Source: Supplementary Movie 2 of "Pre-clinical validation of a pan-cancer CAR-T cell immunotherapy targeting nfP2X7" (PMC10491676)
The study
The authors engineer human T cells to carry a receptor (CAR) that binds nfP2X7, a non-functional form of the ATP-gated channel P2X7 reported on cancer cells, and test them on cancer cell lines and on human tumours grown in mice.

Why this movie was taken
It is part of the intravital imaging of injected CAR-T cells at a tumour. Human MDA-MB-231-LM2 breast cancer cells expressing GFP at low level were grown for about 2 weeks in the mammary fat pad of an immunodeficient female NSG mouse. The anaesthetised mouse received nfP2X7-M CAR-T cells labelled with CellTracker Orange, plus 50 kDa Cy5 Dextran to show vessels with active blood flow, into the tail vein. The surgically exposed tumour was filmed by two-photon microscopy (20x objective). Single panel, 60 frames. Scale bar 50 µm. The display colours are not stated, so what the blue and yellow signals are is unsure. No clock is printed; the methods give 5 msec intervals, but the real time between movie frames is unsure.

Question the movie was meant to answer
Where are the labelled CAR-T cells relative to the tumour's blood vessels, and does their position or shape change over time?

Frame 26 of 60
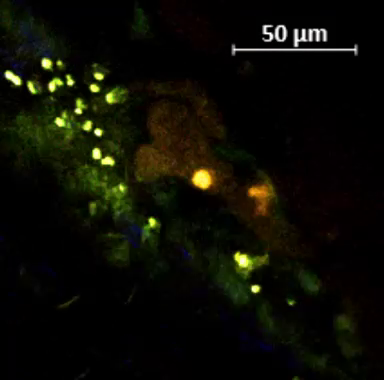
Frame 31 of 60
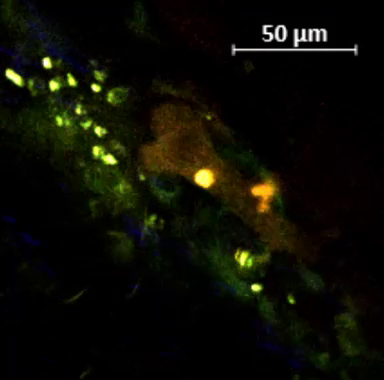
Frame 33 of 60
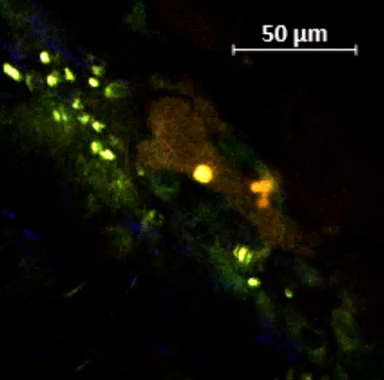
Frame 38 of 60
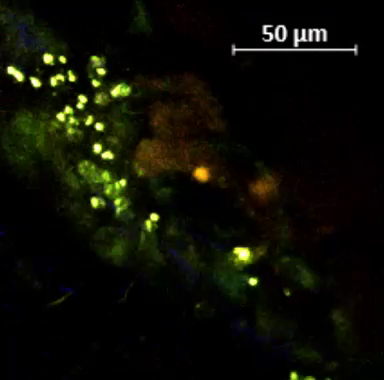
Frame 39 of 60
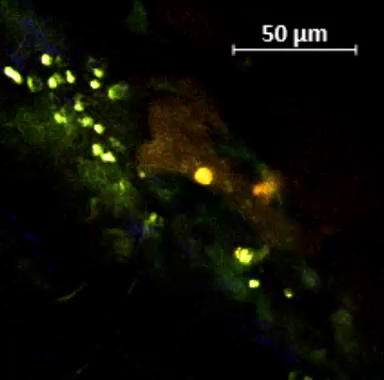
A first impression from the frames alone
The protrusion pointing along the vessel is withdrawn before the cell body leaves sideways. Frames: from about 26 to 34 the cell holds a bar at the strip's outer edge plus a short beaded arm running along the strip. The arm is a stub by 36-38 and is gone at 39-44, while the body moves outward on a different axis. The arm does not return at 39-43, when landmarks resemble earlier frames, so depth alone explains it poorly. Known: T cells on endothelium extend and retract exploratory protrusions before crossing. Inference: the cell may give up one front along the vessel and choose a new one at the wall, so front switching could be a step in CAR-T exit. A fragmenting cell or two overlapping cells would be less interesting alternatives.

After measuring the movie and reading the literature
T cell loses side arm during vessel exit
In one filmed CAR-T cell at the edge of a tumour blood vessel, a short side arm on the vessel side is lost and then the cell moves outward faster, but one cell seen in one plane cannot show whether it changed its front or just pulled in a trailing part.

Leaving a vessel requires a T cell to push part of itself through the wall and draw the rest after it. The first reader saw a CAR-T cell withdraw an arm along a tumour vessel and then leave sideways, and proposed that it gave up one front for another. The tests that would decide this (z-stacks, labelled endothelium, a clock, a front or rear marker, more crossing cells) do not exist in this paper. What follows concerns one event in one cell.

The arm and its loss are real. With frames aligned to a round neighbouring CAR-T cell that keeps its shape, the second cell is T-shaped in frames 26-35, with an arm of about 7 µm. Arm contrast peaks at 0.89 of the bar in frame 30 and falls to 0.14 by frames 40-41, while the lower limit of the cell shortens step by step. No orange fragment remains. Frames whose surrounding landmarks match still differ: 0.14 in frame 41 against 0.80 in frame 32. Tissue depth therefore does not explain the loss, but the cell tilting by itself could contribute, since the bead also dims.

The order is partly as the reader said. Leaving the arm out of the measurement, the body moves outward at 0.05-0.09 µm per frame in frames 28-37 and at 0.38-0.54 in frames 39-46. Half the arm is lost by frame 36; half of the body shift between frames 28 and 43 is reached at frame 40. This corrected my own first reading of simultaneity. Yet the body had already moved about 2.5-3 µm outward, and part of it lay beyond the dextran edge throughout; how much depends on where the wall is drawn (0.50-0.88 at frame 28). The arm runs about 45 degrees to the vessel, partly toward the lumen.

This fits release of a vessel-side rear or lateral part by a cell already straddling the wall, which I favour at about 50%. It also fits a front switch, about 20%. Cause and front identity are untested.

The paper shows this cell as its example of transmigration; its two stills fall either side of the T-shaped phase, which it does not mention. Movie 1 has no recognisable crossing and cannot test repetition.

The nearest known result is that 11 of 40 T cells on cultured endothelium withdrew blocked pseudopods; rear myosin-IIA in crossing T cells and retraction of stretched uropods are also described. What remains new is a single CAR-T example in a living tumour vessel.

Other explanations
1. Front switch: an exploratory arm is abandoned, then the body advances on another axis (about 20%). For: arm half-lost by f36, body half-shift at f40, rate rises from 0.05-0.09 to 0.38-0.54 µm/frame. Against: about 2.5-3 µm of outward shift and an outer lobe precede arm loss; the arm points partly inward.
2. The cell or arm tilts out of the focal plane (about 17%). For: drifting focus, single plane, bead dims as well as shortens. Against: landmark-matched frames lack the arm, but this fixes the tissue plane only, not the cell's own rotation.
3. Second overlapping cell or fragment (about 8%). For: bead and narrow neck. Against: joined to the bar and no orange object remains; arm green/red about 0.6, as in dim parts of the cell.
4. Passive displacement by tissue motion (about 5%). Against: the round cell and dextran edges stay registered while this cell shifts about 10 µm.

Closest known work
NEAREST, PMC5810271 (opened in passages): T cells crossing endothelial monolayers; 11 of 40 retracted pseudopods from the subendothelial space back to the apical surface when blocked by focal adhesions. Same: a T cell gives up a protrusion around crossing. Differs: in vitro, far-side pseudopod; here a vessel-side arm. Left as new: only 1 CAR-T cell in a living tumour vessel losing a vessel-side arm before its faster outward shift.
PMC13694715 (opened in passages): uropods stretched at vessel exit sites are retracted by Rho. Differs: neutrophils and fly hemocytes.
PMC3777879 (opened in passages): myosin-IIA at the uropod of crossing activated T cells; knockouts have multiple protrusions. Differs: in vitro crossing.
PMC4657048 (review, opened in passages): T cells extend and retract 0.2-1 µm probing protrusions (about 20 s). Differs: the arm here is about 7 µm.
PMC6365440 (opened in passages): T-cell exit into islets is an extended process; no arm retraction in the passages read.
PMC6071013 (opened in passages): intravital methods for tumours; nothing on arm retraction in the passages read.
PMC10491676 (source): reports the exit, not the arm.

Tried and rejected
My first draft called arm loss and outward movement simultaneous, using a centroid that included the arm. Losing the arm shifts that centroid by itself; with the arm excluded, the fast movement follows arm loss, so that claim is withdrawn. The '75% outside at f28' figure is also withdrawn as a single value: it is 0.50-0.88 depending on the wall line, and early per-frame edges lay at 28-33 px, not 27.
Whole-frame registration was affected by focus, so the round cell was the reference. Frame 1 fits poorly and frames 2-3 nearly repeat it. Whole-cell orientation was not used, because the T shape dominates it. A median vessel outline was contaminated by the cell. The inner-limit measure after f47 in a check is contaminated by yellow-green puncta. Literature searches found no report of this branched shape in CAR-T cells, within open titles and abstracts only.

